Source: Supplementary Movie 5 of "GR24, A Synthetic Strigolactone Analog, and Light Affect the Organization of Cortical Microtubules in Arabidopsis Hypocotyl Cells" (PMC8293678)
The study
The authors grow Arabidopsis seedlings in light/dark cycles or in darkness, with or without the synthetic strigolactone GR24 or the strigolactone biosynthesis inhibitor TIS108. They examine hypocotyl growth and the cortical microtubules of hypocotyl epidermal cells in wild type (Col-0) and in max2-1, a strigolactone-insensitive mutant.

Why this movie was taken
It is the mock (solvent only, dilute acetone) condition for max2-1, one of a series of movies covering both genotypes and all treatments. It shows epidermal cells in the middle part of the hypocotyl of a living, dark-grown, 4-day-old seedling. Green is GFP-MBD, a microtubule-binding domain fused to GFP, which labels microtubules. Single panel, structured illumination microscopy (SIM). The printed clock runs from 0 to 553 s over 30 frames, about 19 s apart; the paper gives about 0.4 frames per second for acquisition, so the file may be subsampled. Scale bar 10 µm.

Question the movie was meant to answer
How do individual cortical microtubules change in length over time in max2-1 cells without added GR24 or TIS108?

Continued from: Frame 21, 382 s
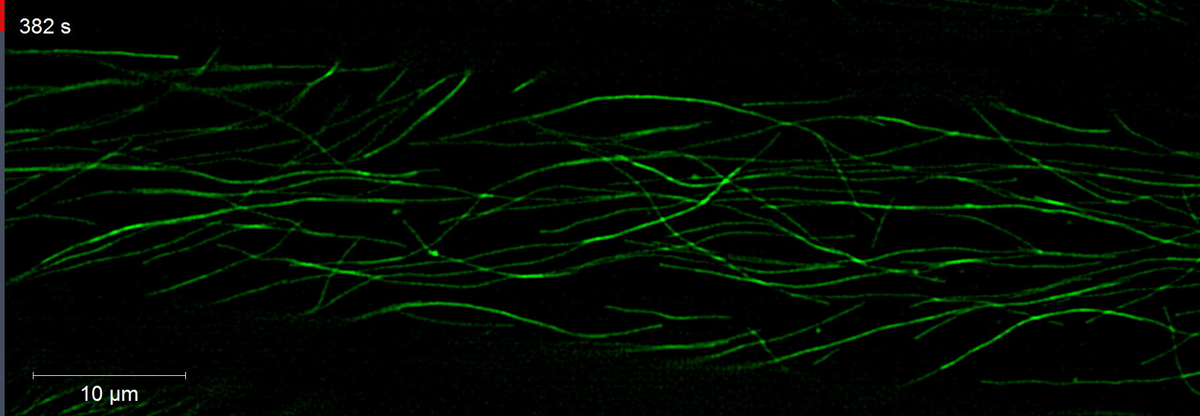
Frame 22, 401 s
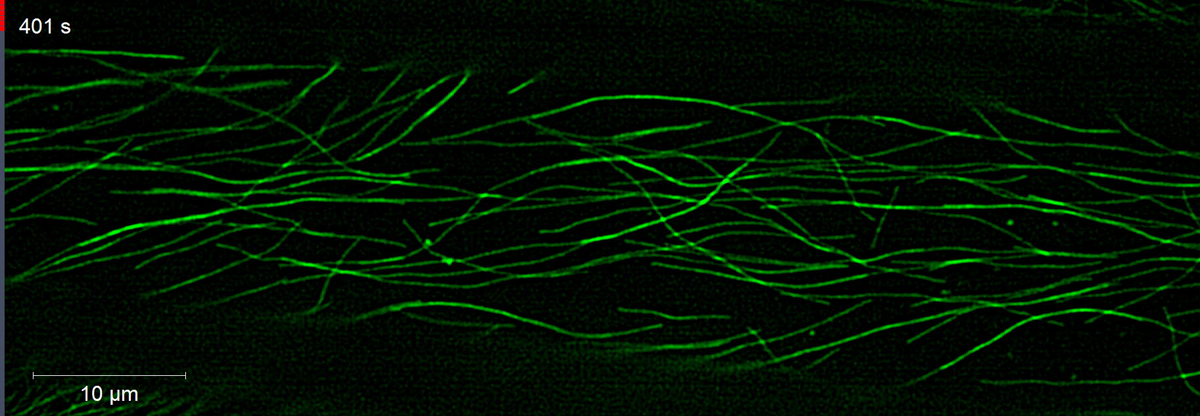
The fast depolymerisation of the free microtubule along the lower cell edge has nearly stopped. Its left end loses only another 0.8 µm or so, averaging about 2.5 µm per minute compared with roughly 16 before. It may have paused, or shrunk further and been rescued between frames; net growth has not yet returned. The right end is still static and about 7 µm of polymer survives, supporting the view that this end is a stable minus end.

Fast loss has moved elsewhere. In the right-hand cortex, a long oblique microtubule loses about 6 µm from its lower end, back through a longitudinal bundle, while the filaments it crossed stay sharp. On the left, a longitudinal end loses about 3.5 µm and an oblique one about 3.3 µm. Display background is higher, so these losses are real; at 10–19 µm per minute, plus-end catastrophe is likely.

The left end of the microtubule merging into a longitudinal bundle adds about 0.6 µm, the transverse stub gains roughly 0.9 µm upward, extending its rescue, and oblique tips at lower left add about 0.6 µm. Partners in the same cortex thus grow, pause and shrink independently, and the max2-1 array keeps its alignment.

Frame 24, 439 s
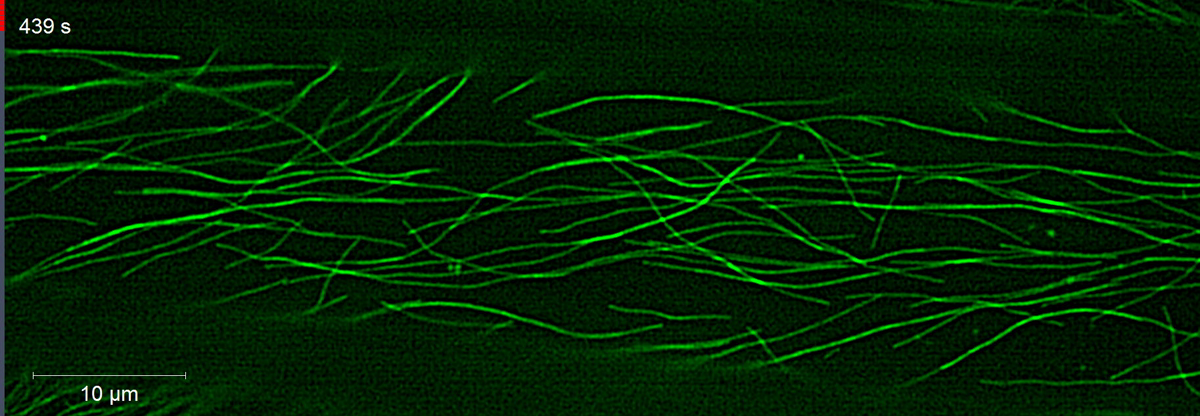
Plus ends on the same bundles now behave independently. The upper arc's left end, which often grew earlier, withdraws about 2.5 µm by 420 s and a further 4 µm or so by 439 s, probably after catastrophe, while the rest of the arc holds. At the right, an oblique microtubule shortens in two similar steps, back through a longitudinal filament. Nearby, one longitudinal end loses 5 µm or more while a bright overlap just below lengthens by about 1.3 µm, suggesting growth along a neighbour. Display background is higher at 439 s, so dimming does not explain these losses.

Recovery also occurs. The free microtubule along the lower edge barely moves until 420 s, then regains about 0.5 µm on the left, while its right end remains static, so rescue after a pause is likely. Another oblique end loses about 1.5 µm, then regains about 0.6 µm. The transverse stub now reaches the bundle above it. The max2-1 array keeps its alignment.

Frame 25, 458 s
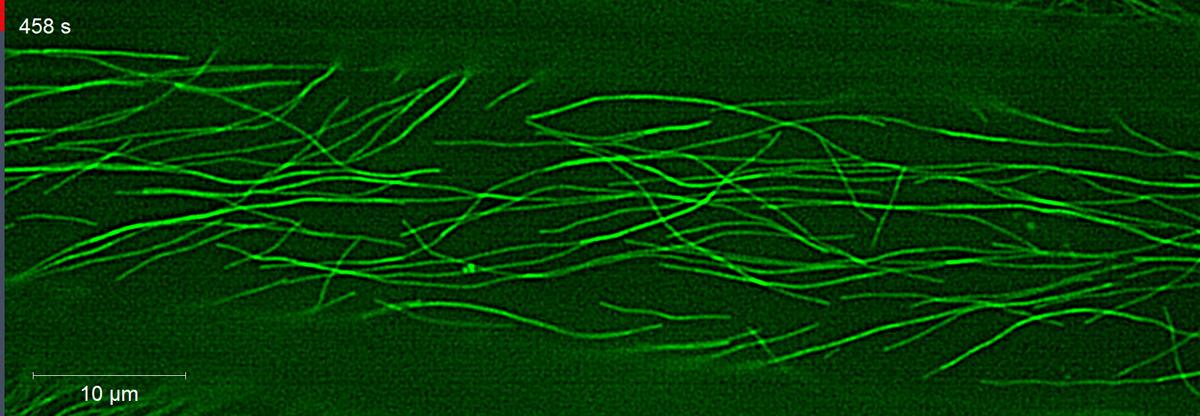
Depolymerisation and slow growth again work side by side in the left cortex, now on near-parallel neighbours. One longitudinal microtubule that ran past the edge of view loses at least 2.5 µm from its left side, while its remainder stays in place. At 8 µm per minute or more, plus-end catastrophe is likely, though severing outside the view is possible. The filament just above extends about 0.7 µm in the same direction, and a longitudinal tip near the upper cell edge gains a similar amount, both about 2 µm per minute. Farther right, another longitudinal microtubule loses roughly 3 µm from its left end, and at lower right an oblique one withdraws more than 4 µm from its upper end, the largest loss here.

The free microtubule along the lower edge adds about 0.5 µm more on the left while its right end stays still, supporting rescue and stable minus-end identity. The transverse stub now just passes the bundle it had reached, so contact did not stop it. Display background is higher, which makes faint gains upper estimates but does not explain the losses. The max2-1 array keeps its alignment.

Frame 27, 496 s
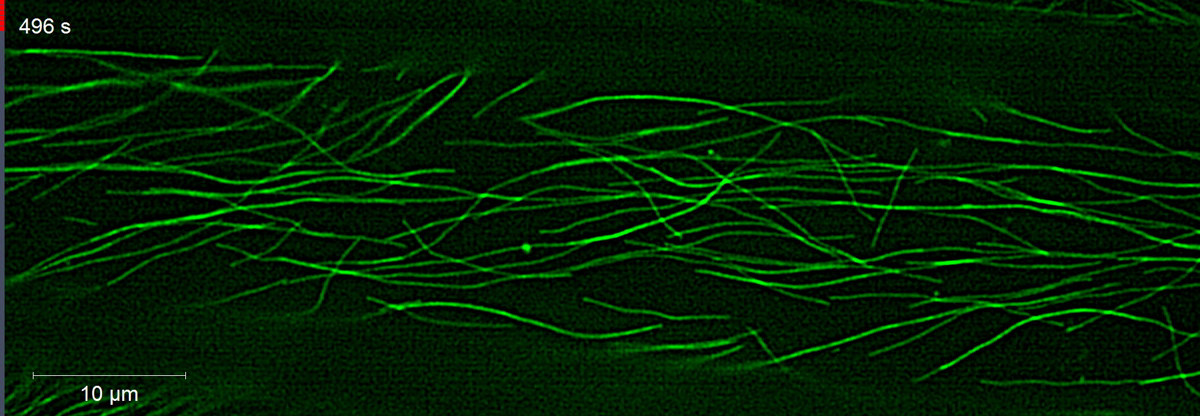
Shrinkage outpaces growth at several ends by 477 s, but the fast phases are brief. At lower right, the oblique microtubule that had begun to shrink loses about 5 µm more. Another, near the edge of view, withdraws about 3 µm toward its crossing with a steep microtubule, then regains about 0.4 µm by 496 s, probably a rescue. In the left-central cortex, a short oblique one about 3 µm long vanishes. Plus-end depolymerisation after catastrophe is likely. A longitudinal microtubule below the central bundles loses over 2 µm from its left end by 477 s, then stops at the same point where it stopped at 248 s, so a stable segment or partner probably begins there.

Recovery is also visible: in the left-central cortex, a free end loses about 1 µm, then regains about 0.4 µm by 496 s. Close by, another tip extends about 1 µm to meet a longitudinal microtubule at a shallow angle, with zippering or crossing still undecided. The transverse microtubule pushes about 1.4 µm further past its bundle, with its lower end static, and the free lower-edge microtubule adds about 1 µm on the left. The image is darker at 496 s, but most losses had already occurred, and the max2-1 array keeps its alignment.

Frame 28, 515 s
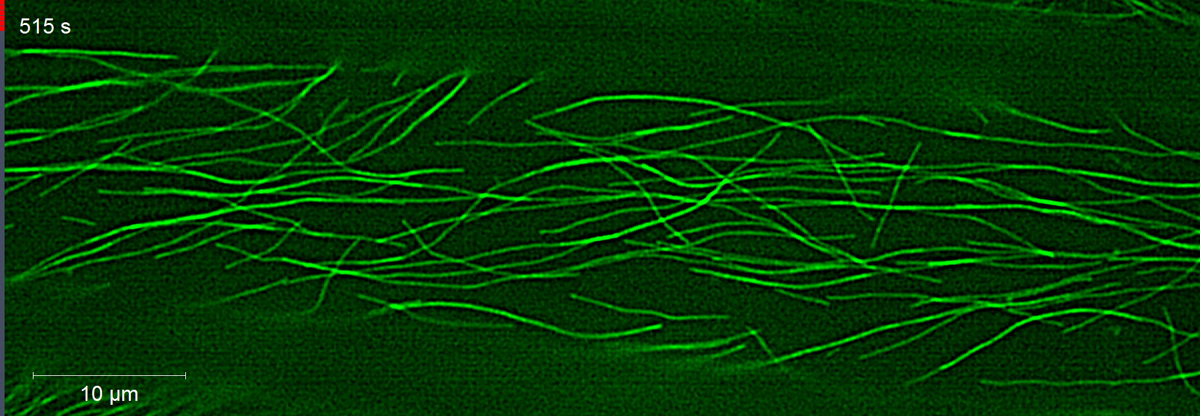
Catastrophe strikes several neighbouring microtubules at the left of this max2-1 cell. A longitudinal one and a gently oblique one below it each lose about 3.5 µm from their left ends, averaging about 11 µm per minute, and a third, along the upper cell edge, loses about 1.5 µm from its right end. Shrinkage is thus not confined to one direction. The retained parts stay in register and sharp, and display background is higher, so sliding or dimming is unlikely. Plus-end depolymerisation fits best, although severing with rapid loss of the outer piece could look the same. The upper-edge end stops where its bright stretch begins, as at 362 s. In the upper arc, one member withdraws about 2.5 µm, leaving a single dim strand that ends near the old position.

Between these losses, a longitudinal tip and a shallow oblique one each add about 0.6 µm, the latter reaching the filament beside it. A short free microtubule, only about 2 µm long, persists almost unchanged. The lower-edge microtubule gains nearly 1 µm on the left while its right end stays still, and the transverse one adds about 0.5 µm upward, so both rescues hold. The array keeps its alignment.

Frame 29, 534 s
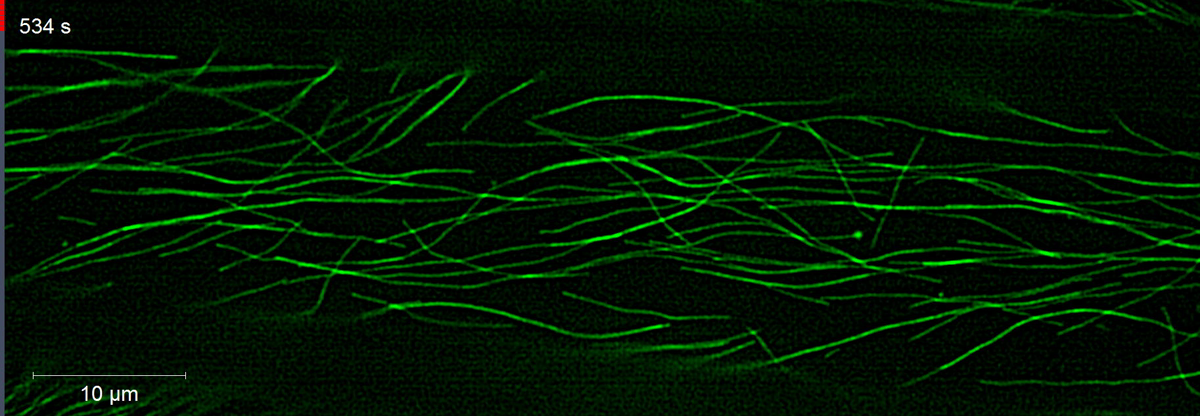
Fast shrinkage has largely stopped in the left cortex, but it strikes at lower right in this max2-1 cell. There, an oblique microtubule that splits from the rising bundle, and whose free end had been growing slowly, loses about 3.4 µm. Display background is lower, but its remaining part is as sharp as before and similar filaments are unchanged, so this is probably catastrophe.

On the left, the two microtubules that lost about 3.5 µm each withdraw only another 0.1–0.4 µm, and the upper-edge one's right end holds still. Their catastrophes have probably given way to pause, perhaps after a rescue between frames, but none shows net regrowth yet.

Between them, the longitudinal tip and the oblique one continue to add about 0.5–0.6 µm, near the usual 2 µm per minute. In the upper arc, the member that withdrew regains about 0.5 µm along the dim strand, probably a rescue, while that strand's own end does not move. The lower-edge microtubule adds about 0.4 µm on the left with its right end static, and the transverse one gains about 0.5 µm upward, so both earlier rescues persist.

New bright puncta off the filaments are probably mobile cytoplasmic bodies. The array keeps its alignment.

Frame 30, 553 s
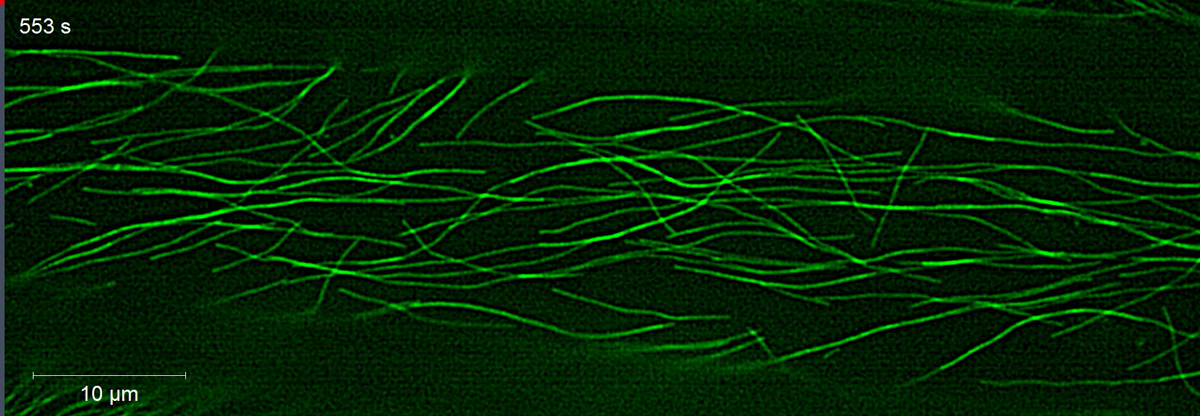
In the final interval, catastrophe and slow growth still coexist in this max2-1 cell. At lower right, the oblique microtubule that had already lost about 3.4 µm loses another 3.5 µm and is gone back to the rising bundle, a sustained shrinkage at about 11 µm per minute. A longitudinal one just above loses about 2.5 µm from its left end. Display background is higher, so these are real losses, probably plus-end depolymerisation.

The lower-edge and transverse rescues persist: the transverse microtubule adds about 0.6 µm upward to meet the next longitudinal filament while its lower end stays still, and the lower-edge one gains about 0.8 µm on the left with its right end static. The upper arc's does not: the regrowing member withdraws about 0.6 µm again, while the dim strand beside it keeps its end. On the left, the gently oblique microtubule that lost about 3.5 µm now regains about 0.6 µm. The earlier bright puncta disappear without altering nearby filaments, consistent with mobile bodies.

Across 553 s, ends mostly grow near 2 µm per minute, punctuated by rapid shrinkage, pauses and rescues, while the array keeps its alignment. Microtubule dynamics therefore do not require MAX2; whether they are altered needs the wild-type movie.

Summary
In this max2-1 hypocotyl epidermal cell, microtubules tethered beneath the plasma membrane change length mainly at one end, by dynamic instability, while the array keeps its mostly longitudinal alignment from 0 to 553 s. Tips usually grow slowly, near 2 µm per minute, probably by adding GTP-tubulin. They then abruptly lose several micrometres, often over two successive frames, probably after catastrophe. Losses of 2 µm or more occur somewhere in nearly every interval, and reach 6 µm or more in one at 38, 134 and 401 s. Some stop or reverse (77, 134, 362, 420–439, 496 s); others run nearly or fully to completion (77–96, 134, 305, 553 s).

The free lower-edge microtubule shows the cycle best. It grows about 6 µm between 134 and 343 s, shrinks from its left end at 382 s, nearly stops at 401 s and regrows from 439 to 553 s, while its right end, probably the minus end, stays still. Crossings neither reliably stop nor protect growing ends, and one opens into a gap at 191–210 s, probably through katanin severing. Neighbours change state independently, so the array can persist while its members turn over.

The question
Individual microtubules in this max2-1 cell lengthen slowly and shorten fast, with pauses and rescues. Growth is mostly 1–2.5 µm per minute; clear shrinkage often averages 10–20. In wild-type cotyledon cells, plus ends were reported to grow at about 7 and shrink at about 19 µm per minute [PMC5443160], so growth here looks slow, but cell type and imaging differ. The best evidence is the lower-edge microtubule (134–343, 382 and 439–553 s) and the transverse one (305–553 s), because each has one static end.

The movie answers the question partly. Directions and growth rates are clear, but frames 19 s apart make fast shrinkage a minimum and hide brief events, and the notes give no catastrophe or rescue frequencies. One cell cannot show what losing MAX2 changes; that needs wild-type and treated movies. MAX2 also serves karrikin signalling [PMC7950214], so a difference would not by itself point to strigolactone.

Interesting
1. The transverse microtubule collapses to a stub by 305 s, then regrows to about 8.5 µm by 553 s from the same lower end, across aligned bundles. A protected minus end may preserve off-axis polymer that could seed reorientation. I am confident of the regrowth, unsure of its role. EB1 and minus-end markers, with longer recordings, would test this.

2. Some shrinking ends stop repeatedly at the same place. The upper-edge microtubule's right end stops where its bright stretch begins at 362 and 515 s, and a longitudinal one below the central bundles stops at one point at 248 and 477 s. A bundled partner may promote pause or rescue. The rule is not strict: in the upper arc, one member shrinks past the other's fixed end at 515 s. Confidence is moderate for the positions, low for the cause. Faster kymographs with labelled CLASP would help.

3. A crossing is continuous at 172 s but has a gap at 191 s that widens both ways by 210 s. Severing could remove discordant polymer or, if new plus ends survive, multiply it. In dark-grown seedlings, blue light itself triggers katanin-dependent reorientation to longitudinal arrays [PMC10756542], so the light exciting GFP could contribute. Severing is likely, its effect and trigger unknown. Labelled katanin and a max2-1 katanin double mutant would test it.

